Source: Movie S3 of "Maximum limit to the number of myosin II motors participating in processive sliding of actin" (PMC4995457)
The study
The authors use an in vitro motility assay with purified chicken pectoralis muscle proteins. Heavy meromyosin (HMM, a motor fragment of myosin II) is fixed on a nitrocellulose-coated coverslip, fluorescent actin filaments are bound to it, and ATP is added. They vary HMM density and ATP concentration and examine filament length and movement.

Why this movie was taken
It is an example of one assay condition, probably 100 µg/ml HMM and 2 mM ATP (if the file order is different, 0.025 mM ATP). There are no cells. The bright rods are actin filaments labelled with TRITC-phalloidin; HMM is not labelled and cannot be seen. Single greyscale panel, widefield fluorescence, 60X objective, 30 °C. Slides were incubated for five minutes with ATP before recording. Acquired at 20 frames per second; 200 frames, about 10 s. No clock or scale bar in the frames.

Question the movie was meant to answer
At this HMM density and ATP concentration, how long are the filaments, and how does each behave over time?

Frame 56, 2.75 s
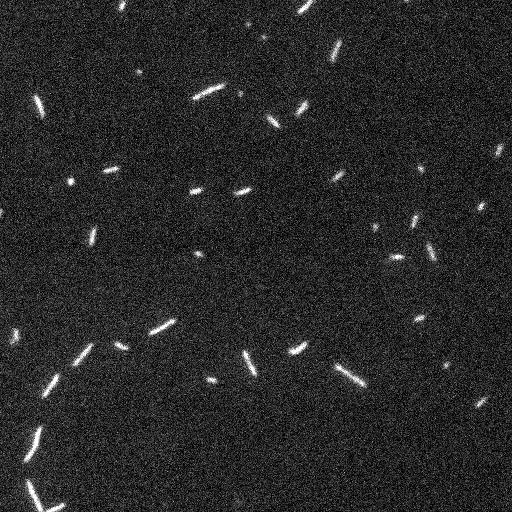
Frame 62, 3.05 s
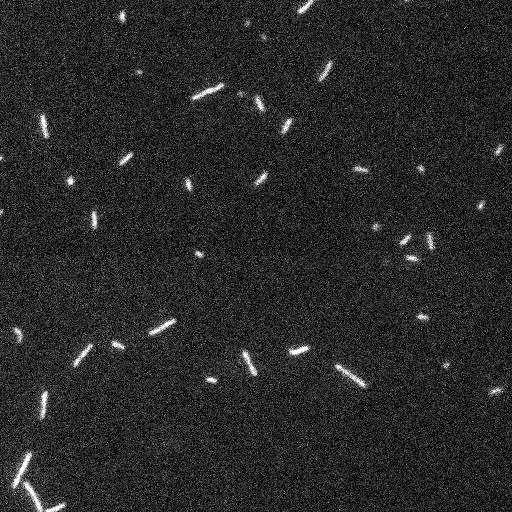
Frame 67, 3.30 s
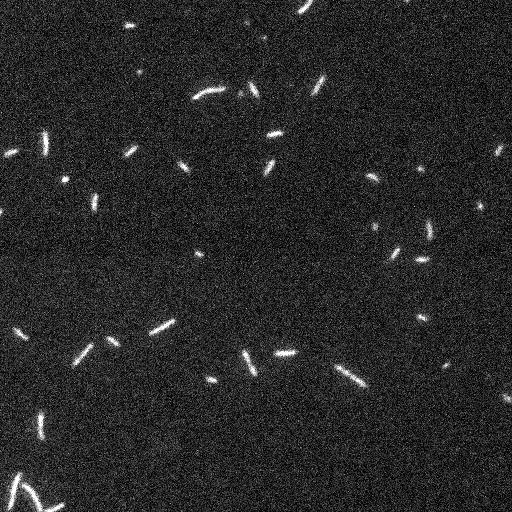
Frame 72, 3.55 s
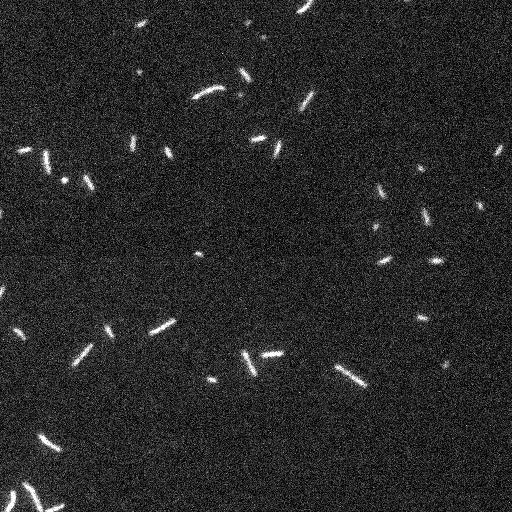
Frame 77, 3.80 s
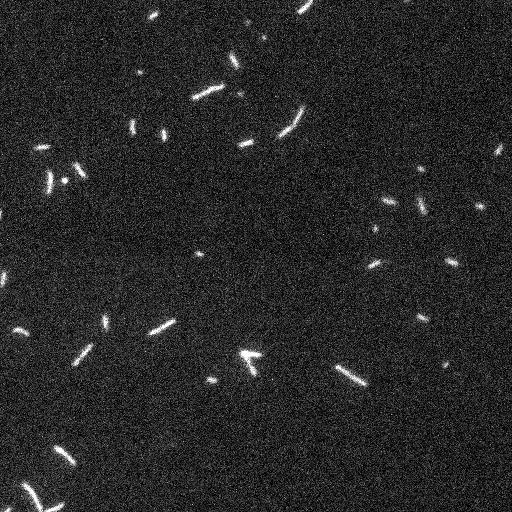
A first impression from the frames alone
A tethered short filament pivots one way through well over half a turn, then partly reverses. Seen in frames: the notes follow this filament's bending but not its cumulative rotation. From 2.55 s it passes from steep, through vertical (2.80 s), the opposite diagonal (3.30 s), flat (3.95 s), back to the first diagonal (4.50-5.45 s), vertical (5.95 s) and the opposite diagonal again (6.50-7.10 s), with its middle almost in place. That is about 250 degrees in one sense, counterclockwise as displayed. It then turns back partway by 9.65 s. The early tight curl also turned its open side counterclockwise (0.50-1.40 s), but the lower hook's opening turned the other way. Established: active heads push a filament along its polarity, and actin is helical, so off-axis torque is possible. Inference: thermal pivoting should wander both ways, whereas a filament pushed against a tethered leading tip can swivel persistently. The repeated hooks during the turn fit active pushing. Steady drift by chance among a few heads remains possible, and camera mirroring is unknown.

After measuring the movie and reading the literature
A snagged actin filament swivels, then reverses
One short actin filament, apparently snagged near its front end on a surface of muscle motors, swings about 105 degrees one way, then about 260 degrees the other way, turns back, and finally glides off front first.

This is one filament in one movie. There is no ATP-free control and the motors are invisible, so the cause is inferred.

The motion itself is real. Tracked at every frame, the filament glides in left end first, stops near the left edge at about frame 10, and swings about 105 degrees clockwise by frame 44, a turn the first reader did not include. It then turns about 260 degrees counterclockwise up to about frame 147, pausing at frames 88-108 and 130-150. It turns back, lets go at frame 158 and glides off. The end followed throughout is the one that leads on departure, so the turn count is right. The pivot is not the middle: until about frame 117 it lies near the leading tip, and later the filament creeps forward and no fixed point fits.

Several results speak against a strong reading. The one-way run alone is only weakly unusual (sign-flip P 0.02 to 0.20). No caught filament in the other movies turned more than about 100 degrees one way (0 of 4 opened, two of them testable). A second caught filament here swings widely but back and forth, and its bend does not predict its turn. In the 25 ug/ml movie, only two of six caught filaments show the link.

What favours motor pushing is shape. In nine of nine turning episodes the filament was bent, just beforehand, in the sense of the coming turn, although three of the four clockwise bends are small. I calibrated this measure: 21 of 23 gliding filaments in the same movie show the link, and only three of nine held rods do. So it marks active driving rather than a fitting error. Because gliders show it too, it does not prove buckling against a pin; that part rests on the front pivot and the known polarity. I put active pushing against a front catch at about 75%, thermal pivoting at about 20%.

A fixed handedness is not supported: the filament turns both ways, and gliders split 16/14 and 20/23 in two movies. The third splits 0/7, too few to weigh.

The source paper shows the leading tip slowing while the rear advances, as a prelude to breakage, and excludes filaments that do not slide steadily. Figures 3, 4, 6, 7, S1 and S2 contain no pivoting. The nearest opened paper, PMC12056559, simulates rotation and reversal of pinned filaments and cites 1995 experiments. What is left is a single short-filament example with known polarity: ordinary physics, nicely visible.

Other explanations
1. Thermal pivoting about a catch, one-way run by chance: about 20%. For: estimated free end-pivot diffusion of a 1.8 um rod is large enough; sign-flip null P 0.02-0.20; the sense reverses; the second swinger has no bend-turn link. Against: pauses of about 1 s, faster-than-diffusive turning, and a bend-turn link like that of gliders and unlike held rods.
2. Off-axis motor torque with fixed handedness: about 3%. Against: the same filament turned about 105 deg clockwise, 260 counterclockwise, then about 80 clockwise; gliders split 16/14 (main) and 20/23 (S1) counterclockwise/clockwise. Against my rejection: S2 gliders split 0/7, mean under 2 SEM and too few to weigh. PMC12867714 gives near-straight paths for skeletal myosin II.
3. Tracking, drift or duplicate-frame artefact: about 2%. Against: small frame steps, direction of glide-off agrees with the tracked end, six caught objects in the same field stay within 25 deg, and frame differences never drop towards zero.

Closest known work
Nearest opened: PMC12056559, simulations of an end-pinned filament on motors: fluctuation, rotation, or beating with reversal, without preferred sense; includes 1 um filaments. It cites Bourdieu et al. 1995 (not opened) for experimental rotation and beating of pinned actin on myosin. Same: pinned end, pushing, bend-led rotation, reversal. Different and all that is left as new: one real short filament (about 1.8 um by assumed pixel size) with polarity known from catch and release, and a measured bend-turn lag.
PMC12867714 (passages opened): chiral gliding by myosin XI, near-straight with skeletal myosin II; no pinned filaments in the passages read.
PMC10646037 (abstract only): long-axis rotation with myosin IC, a different motion.

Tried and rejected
First tracker started at frame 1 lost the filament, replaced. Middle pivot rejected for frames 11-117. Fixed handedness rejected. Bend-turn link as an artefact of fitting rejected by held rods (3 of 9 positive). Bend-turn link as specific to pinning also rejected: gliders have it (21 of 23). Generality among caught filaments not supported (2 of 6 in S2; second main swinger r = 0.05). No zero-ATP movie exists; S4 not tracked.

